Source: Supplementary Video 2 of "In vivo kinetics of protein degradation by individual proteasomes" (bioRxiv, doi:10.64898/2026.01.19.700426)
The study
The authors image single, very long repeat proteins (SERPs), made by ribosomes going round a circular RNA, in living human U2OS cells, to measure how individual proteasomes process their substrates.

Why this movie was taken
It belongs to the basic description of the assay. Cells stably express a SunTag antibody fused to the green fluorescent protein mStayGold, which binds SunTag epitopes repeated along each SERP, so spot brightness reports how much labelled protein is present. A membrane-anchored ALFA-tag nanobody (ALFANb-CAAX) tethers SERPs to the plasma membrane. The RNA carries a let-7a microRNA site; its cleavage stalls the ribosome and is designed to target the SERP to the proteasome from its C-terminus. No inhibitor is mentioned. Three individual SERPs are shown side by side, apparently as separate crops. Intensity is shown in false colour, apparently dark blue (low) to yellow (high). One image every 60 s; no clock is visible in the first and last frames. Scale bar 1 µm.

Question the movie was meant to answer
How does the fluorescence of each single SERP change over time, and do the three behave alike?

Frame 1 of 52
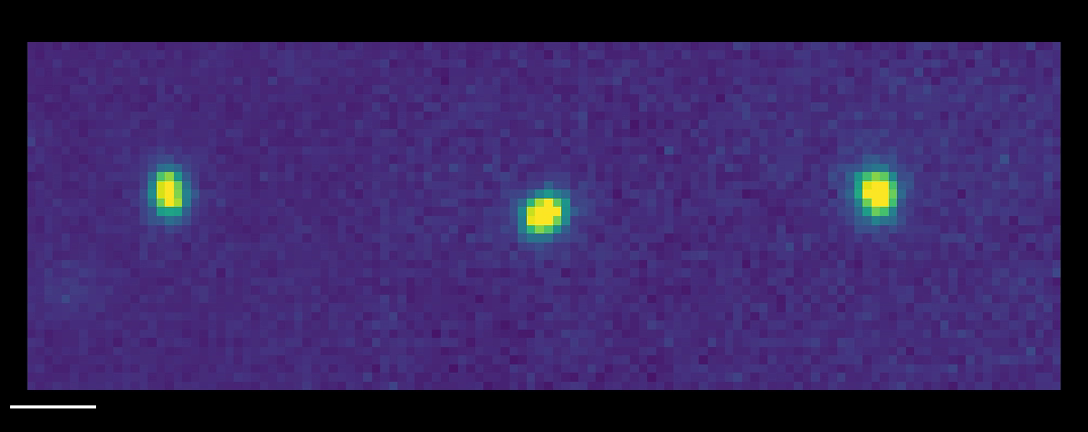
Each SERP is one giant polypeptide, made by a ribosome circling an RNA with no stop, so the same SunTag epitopes recur along its length. Many mStayGold-tagged antibodies bind one chain, making it visible as a single spot, and ALFANb-CAAX holds it at the plasma membrane so it can be followed for the whole movie. Cleavage of the RNA at its let-7a site should stall the ribosome near the broken end. In other work, ribosome-associated quality control splits such ribosomes and marks the stuck nascent chain with ubiquitin; the proteasome's ATPase ring then unfolds the chain and threads it into the proteolytic chamber. Here that should begin at the C-terminus and strip off epitopes with their antibodies, so dimming would report how much chain has been consumed.

At the start, all three SERPs still carry many antibodies: each is a compact, diffraction-limited spot far above the dim surroundings, which probably include unbound antibody. The first has a slightly smaller bright core, perhaps a shorter chain, but the cores appear to reach the top of the display scale, so lengths cannot be ranked and early losses could be hidden. Neither ribosome nor proteasome is labelled, so one frame cannot tell whether degradation has begun.

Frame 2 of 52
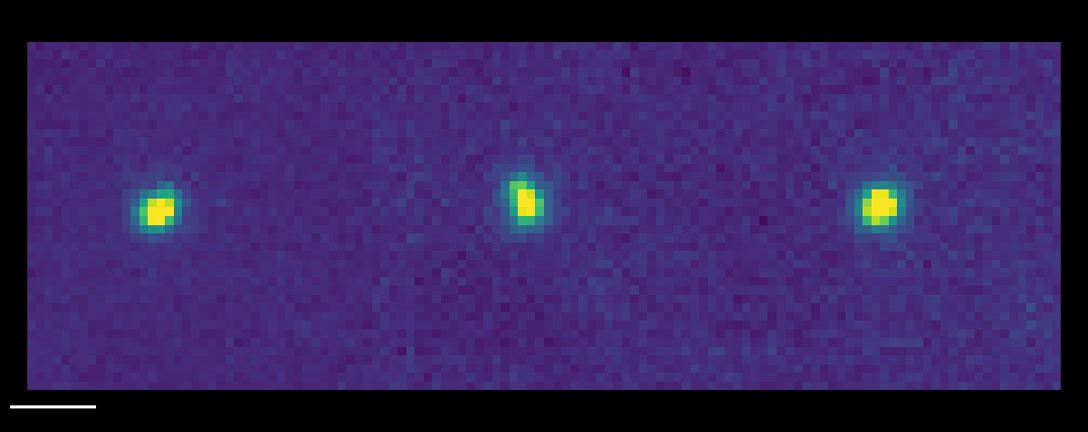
All three SERPs remain long, heavily antibody-coated chains held at the membrane, and none shows a clear loss of labelled protein in this first minute. Each shifts by only about 0.1–0.3 µm, the middle one furthest. A free cytosolic particle would probably wander micrometres in 60 s, so such small steps fit anchoring by ALFANb-CAAX, perhaps through several nanobodies per chain, though cell movement or re-centring of the crops could also contribute.

The middle SERP's brightest core is narrower and more elongated than before. That could be the first epitopes being removed, but slight movement, focus or where the spot falls on the pixels would do the same, and one interval cannot separate these. The first SERP's core now looks about as large as the middle one's, which weakens my earlier suggestion that its chain is shorter. Any proteasome already engaged has not yet consumed enough chain to show on this near-saturated scale.

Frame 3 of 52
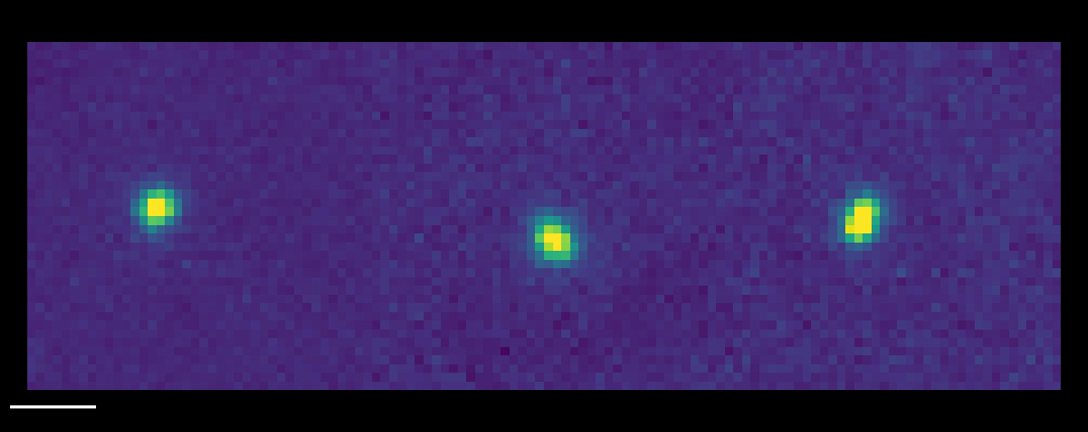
All three SERPs still carry many antibodies, but their brightest cores now look slightly smaller, which may be the first loss of labelled chain. The first SERP's core has contracted and the middle one's is reduced for a second interval, while the third's has narrowed only slightly. Engaged proteasomes pulling in epitopes from the C-terminus would do this, but so would bleaching of mStayGold, a small focus change or the way each spot falls on the pixels. A loss shared by all three at once is a reason to suspect imaging as much as proteolysis, and only continued dimming, at different times or rates in each SERP, would favour individual proteasomes.

The middle SERP moves about 0.6 µm, the third roughly 0.25 µm and the first hardly at all. The middle chain's step is larger than before, yet still modest for a minute, as expected if its membrane anchors diffuse slowly in the lipid bilayer.

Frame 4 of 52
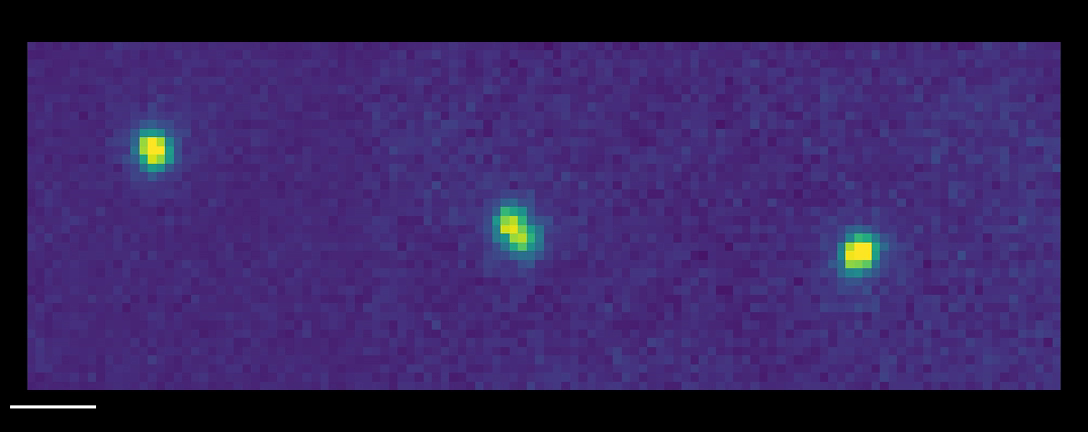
The first SERP may be starting to lose labelled chain, although its core looks about as bright and broad as a minute ago. The signal around the core has narrowed, and the whole spot is down by roughly 15% over two minutes, which is how early proteolysis would show while the core is still clipped at the top of the scale. The third SERP's core has shrunk and its total has dropped by a similar amount in this one minute, so a focus change is still as good an explanation for either. The middle SERP's core is weaker and mostly below the top of the scale, but its total is unchanged: the spot is drawn out diagonally, by movement during the exposure or a partly extended chain, so the same antibodies are spread more widely rather than lost.

The first SERP, almost still before, moves about 0.7 µm and the other two about 0.4–0.5 µm, each in a different direction. Such varying steps fit tethered chains diffusing in the membrane, so mobility is not a fixed property of each chain.

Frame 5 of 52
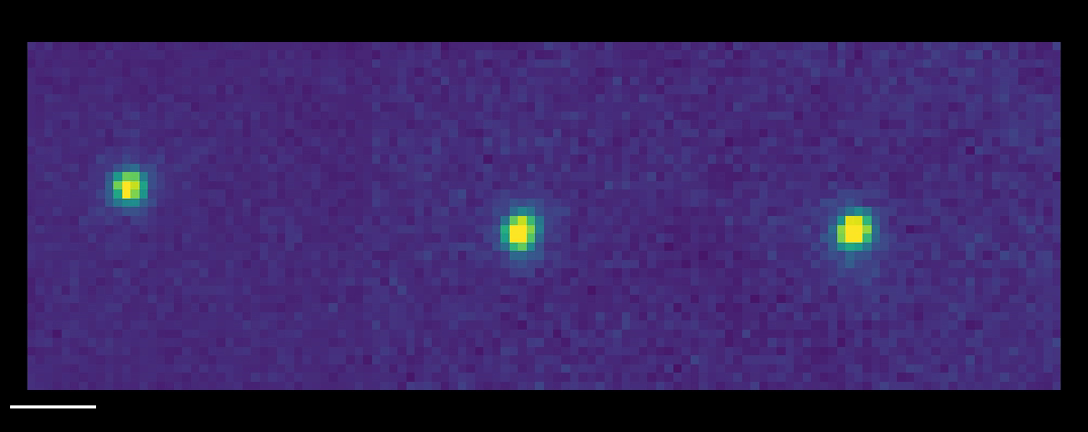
The first SERP now carries the weakest signal of the three and is probably losing labelled chain. Its brightest core shrinks to about two pixels and its surround weakens too, without the spot spreading out, so blur is a poor explanation; its summed signal has fallen in each of the last three minutes and is about a third below its early level. A proteasome pulling in epitopes from the C-terminus would do this. Bleaching common to all three is less likely, because the third holds steady this minute, but a local change in membrane height remains possible.

The middle SERP is compact again with a brighter core, so its dimming last frame was mostly spreading of the same antibodies. Its brighter core does not mean it has gained or kept everything: the spot is narrower and its total is slightly lower, a change still within flicker. The third regains part of its core without gaining total signal. The first chain moves about 0.5 µm, the third about 0.3 µm and the middle hardly at all, still consistent with membrane tethering.

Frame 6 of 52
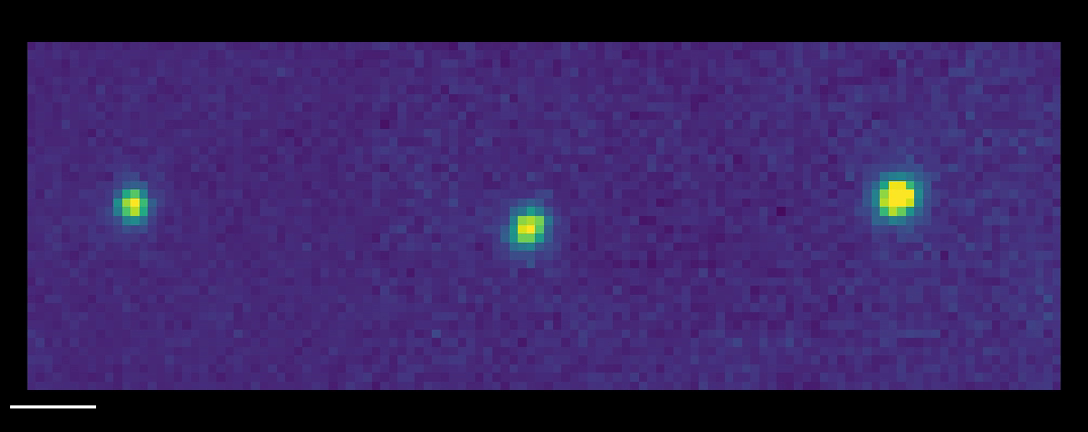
The first SERP keeps losing labelled chain: it has weakened in every minute since the second image and now holds only about 60% of its early signal, while the third certainly shows no loss this minute. The first spot is narrower and dimmer and barely reaches the top of the scale, without spreading out. A proteasome steadily drawing in the chain and displacing its antibodies would do this, and the accumulated drop is now well beyond the flicker seen in its neighbours. The middle SERP's core also falls back and its total slips by about a tenth, with an outline about as broad, so early loss there is possible but not secure.

The third SERP has a larger bright core and a stronger surround than a minute ago, up by about a fifth. Proteolysis cannot add signal; the membrane probably shifted closer to focus, although further antibody binding or continued synthesis by a ribosome not yet stalled is possible. This gain shows how much signal can vary without degradation. The third chain moves about 0.6 µm, the first 0.2 µm and the middle 0.1 µm, so brightness and mobility differ between SERPs.

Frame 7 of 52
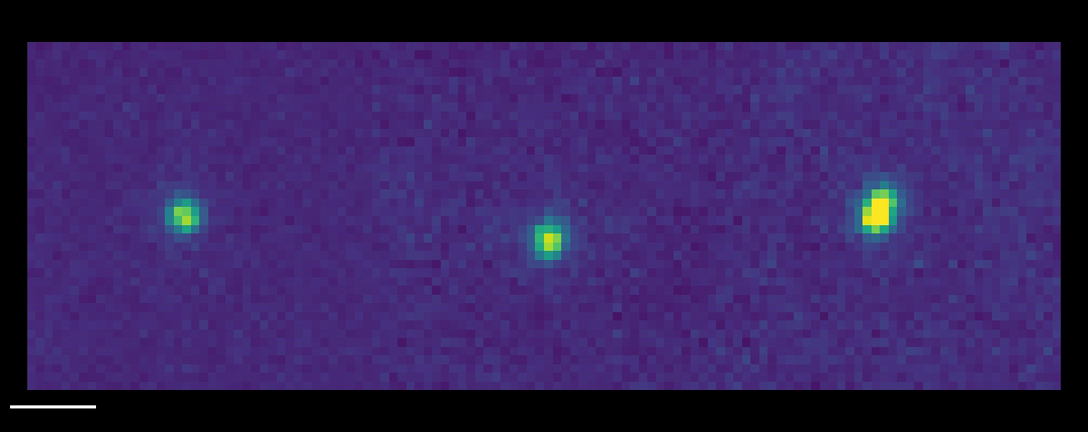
Two chains are now losing labelled protein. The first SERP loses signal for a fifth interval in a row and holds a little over half of what it had at the second image; its core no longer reaches the top of the scale, and the spot stays compact. The losses are similar from minute to minute, as expected if one proteasome keeps hold of the chain, unfolding it and displacing antibodies repeat by repeat. Movement blur explains little, although this chain moves about 0.6 µm, because the summed signal falls as well as the peak.

The middle SERP now weakens by about a fifth, and unlike last frame its outline narrows along with its core, so degradation is the better reading there too, starting a minute or two behind the first. The third keeps a core at the top of the scale, slightly elongated, probably by movement, with no clear loss. Bleaching should affect all three alike, so this divergence favours separate degradation histories, although clipping could hide a modest loss in the third. The middle and third chains move about 0.3 µm, still consistent with tethering.

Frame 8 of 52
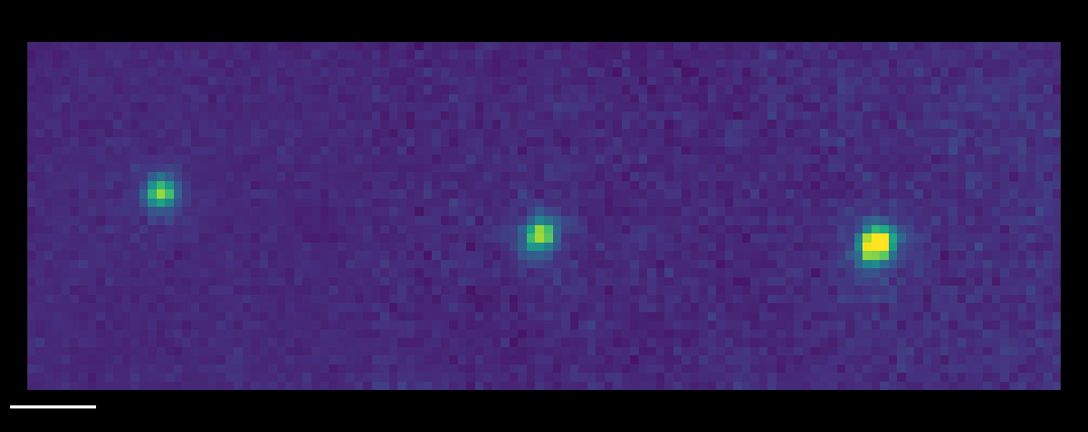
The first and middle SERPs both keep losing labelled chain, as expected with a proteasome engaged on each. The first loses about 15% this minute: its peak is hardly changed, but the spot is narrower and its surround weaker, so the total falls at about the same pace as before. The middle SERP dims less, by under a tenth, with its core below the top of the scale; the spot stays compact and moves only about 0.1 µm, so movement blur explains little. Unequal losses in one minute need not mean unequal threading, since focus flicker adds to both, and images a minute apart cannot distinguish steps from smooth, continuous threading.

The third SERP still reaches the top of the scale. Its core is rounder and smaller and its signal is down by about 12%, no more than the dip from which it recovered earlier, so degradation is possible but not evident, and clipping could mask part of any loss. The first and third chains each move about 0.4 µm, so the still-bright chain is about as mobile as the dimmest.

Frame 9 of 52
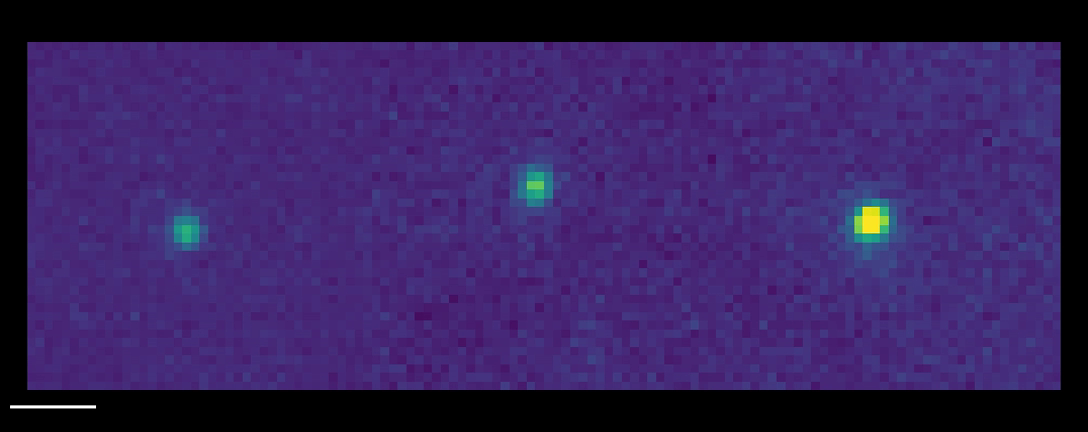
The first SERP loses more labelled chain: its peak falls to somewhat above the middle of the scale and only about a third of its early signal is left. Peak and total fall together, so movement blur cannot easily account for it, although this chain travels about 0.5 µm. The peak drops more abruptly than in recent minutes, but the total keeps close to the steady pace set since the decline began, as expected if one proteasome has stayed engaged and threads at a roughly constant rate.

The middle SERP dims at least as much in absolute terms and now holds a little under half of its early signal, apparently about a minute behind the first. It moves about 0.6 µm, so its near-stillness last minute was not lasting immobilisation.

The third SERP still fills its core to the top of the scale and moves only about 0.3 µm. Its signal is little changed this minute and somewhat below its level three minutes ago, still inside its earlier range. With its signal largely held while the others fall, bleaching common to all three becomes less convincing; its proteasome has not started, or has removed too little to separate from flicker and clipping.

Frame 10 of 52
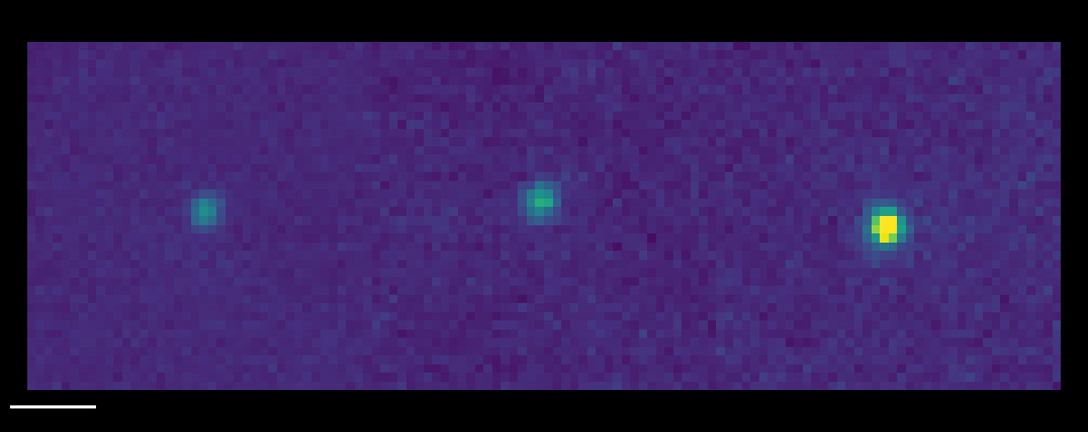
The first and middle SERPs keep losing labelled chain, as expected if a proteasome stays engaged on each and draws epitopes in without letting go. The first falls again to a weak spot, its peak now around or just below mid-scale, so last minute's drop was not a passing focus dip. The middle one's peak drops to about where the first stood a minute ago. It trails the first by about a minute, but unknown starting lengths mean this need not reflect a later start.

The third SERP may now be losing labelled chain too. Its clipped core is smaller, its unclipped rim weaker, and its total is about a quarter below its level four minutes ago, lower than in its earlier dip and without any broadening. A proteasome that engaged within the last few minutes would do this, with clipping hiding part of the loss, but a focus change is not yet excluded. All three move just 0.2–0.3 µm, so large movements cannot explain the dimming, and the shrinking chains remain tethered.

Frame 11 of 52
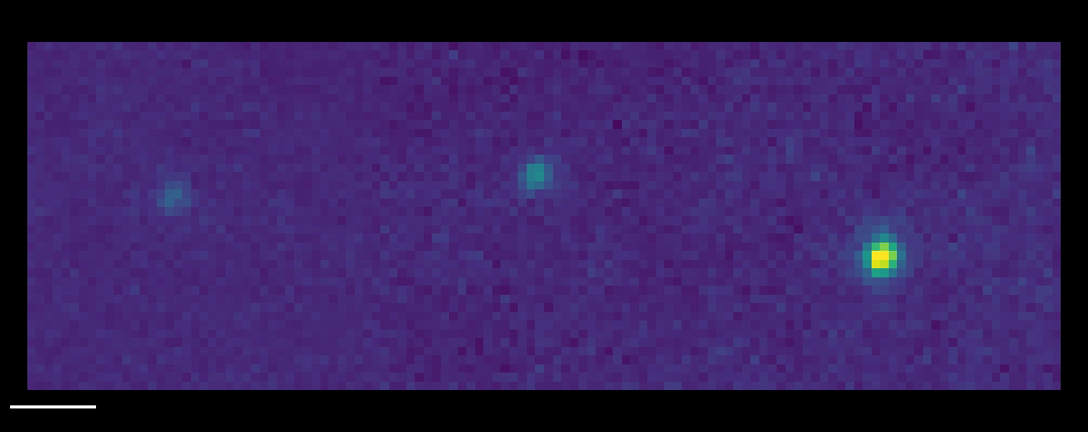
The first SERP is probably close to fully consumed: its peak drops to a faint patch only modestly above the surroundings and about a seventh of its early signal is left, so few labelled repeats remain. It moves about 0.4 µm without spreading, and its summed signal has fallen at a nearly constant pace for eight minutes without recovery, which fits one proteasome staying engaged almost to the N-terminal end better than release of a partly digested chain.

The middle SERP also weakens and stays compact, reaching roughly the level the first had a minute ago. It has now trailed the first by about one minute for two intervals, which hints that the two chains lose epitopes at similar absolute rates, although reading brightness from the colour scale is only approximate.

The third SERP is probably being degraded as well, from a higher level: its core at the top of the scale is smaller again and its total has slipped for a fifth interval in a row, to nearly 30% below its level five minutes ago. The middle and third chains move 0.3–0.4 µm, and even the dimmest remains compact and slow enough to be still tethered.

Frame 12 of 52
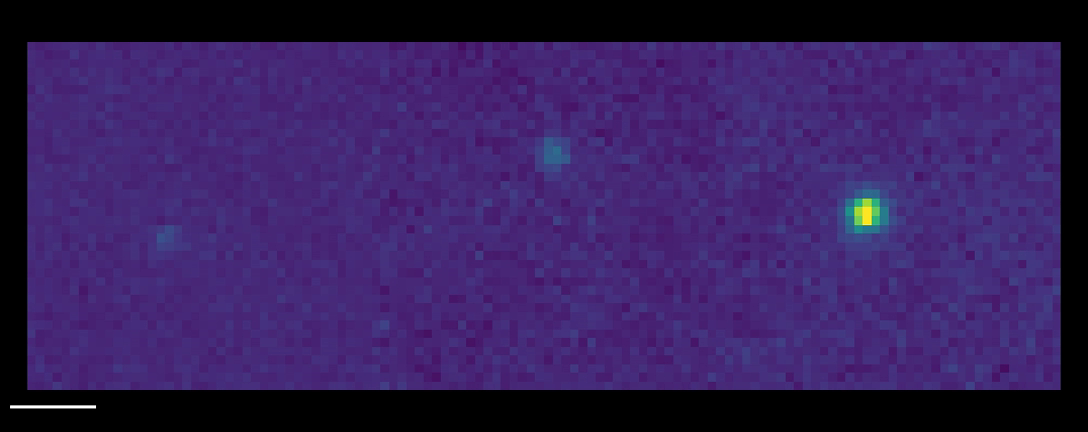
The middle SERP loses much of its remaining labelled chain this minute, its peak falling from near mid-scale to about where the first stood a minute ago. It has trailed the first by roughly a minute for a third interval, which strengthens the hint that both chains lose epitopes at similar rates. It moves only about 0.3 µm and does not spread, so a proteasome that keeps drawing in the chain explains the drop better than blur.

The first SERP is now barely above the surroundings, with well under a tenth of its early signal. Probably only a few antibody-bound repeats are left near its N-terminal end, although a short remnant and noise are becoming hard to tell apart.

The third SERP continues its slower-looking fall: its total drops slightly for a sixth interval, to about a third below its level six minutes ago, and its surround weakens, although two core pixels still reach the top of the scale. It moves about 0.55 µm without broadening. A proteasome removing chain while the core is still clipped would look like this, so I take this as real loss, with its true pace partly hidden.

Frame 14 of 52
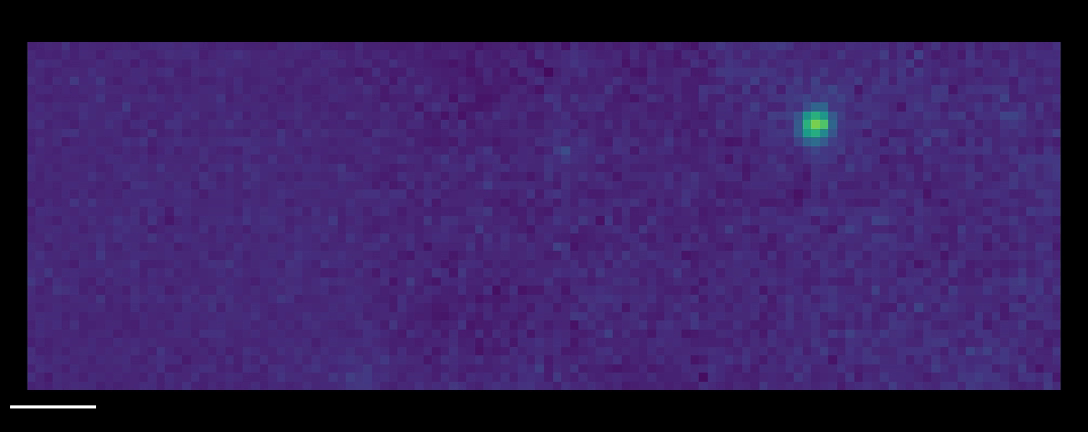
The first and middle SERPs have now lost essentially all detectable labelled chain, while the third is clearly being degraded. The first is a trace after one minute and indistinguishable from the surroundings after two. The middle one fades along the same course about a minute behind, leaving only a trace close to the noise. Proteasomes that held on until nearly the whole chain was consumed fit this smooth approach to background, but a short remnant with too few antibodies to see, or one that slipped its tether, would look the same.

The third SERP's core falls below the top of the scale and then drops again, with no broadening, leaving less than half of the signal it had eight minutes ago. It moves about 0.4 µm and then 0.85 µm, so motion may add to the second drop but not easily the first. With the core no longer clipped, each minute's loss is about as large as those of the other two chains when they were this bright, so its proteasome is probably threading at a similar pace. Its decline lags the first by roughly six or seven minutes, through later engagement or a longer chain.

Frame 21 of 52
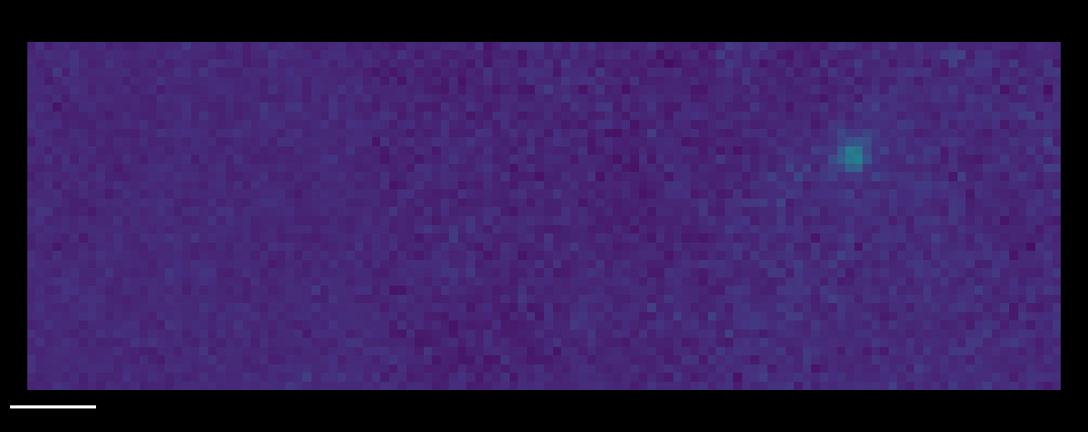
The third SERP stops losing labelled chain partway, so its proteasome has probably paused or let go. Its signal falls for about three minutes, from well above mid-scale to a little below it, then stays there for the last four, varying only within flicker. The first and middle chains went from a similar level to background in about three minutes, so slower threading alone fits poorly. A stretch that resists unfolding, a collision with bound antibodies or nanobodies, or release of a shortened chain could each halt it; brightness cannot tell an engaged, stalled proteasome from a departed one. The plateau also makes steady bleaching a poor explanation for the earlier fall.

The remnant stays compact and moves about 0–0.4 µm per minute, so it is probably still tethered. The other two chains show no recovery, and the middle one's last trace has gone, consistent with essentially complete consumption there.

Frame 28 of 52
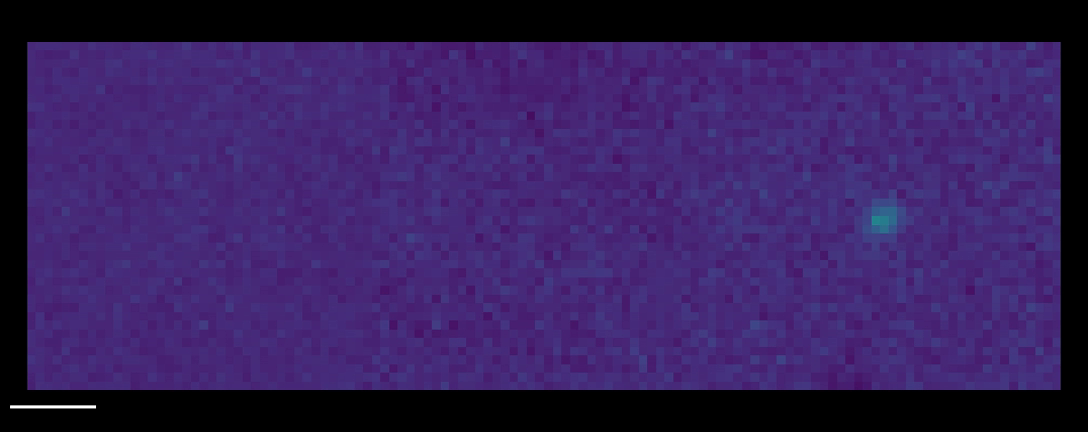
The third SERP remains a stable, partly consumed remnant, with no net loss of labelled chain over another seven minutes. Its signal stays a little below mid-scale, varying only within flicker, so the arrest now spans about eleven minutes. The other two chains went from a similar level to background in about three, so continued slow threading looks still less likely, and mStayGold bleaching must be minor. If the proteasome is still attached, it is probably jammed. If it let go, the remnant may lack a new degradation signal: in other work the proteasome's Rpn11 removes ubiquitin as a substrate is drawn in, leaving a released fragment hard to recapture. The movie cannot separate these.

The remnant moves back and forth by up to 0.4 µm per minute, ending only about 0.8 µm away. Such small, changing steps fit confinement to the membrane, probably by several nanobodies, as one lipid anchor would usually diffuse faster. The first two SERPs show no return of signal.

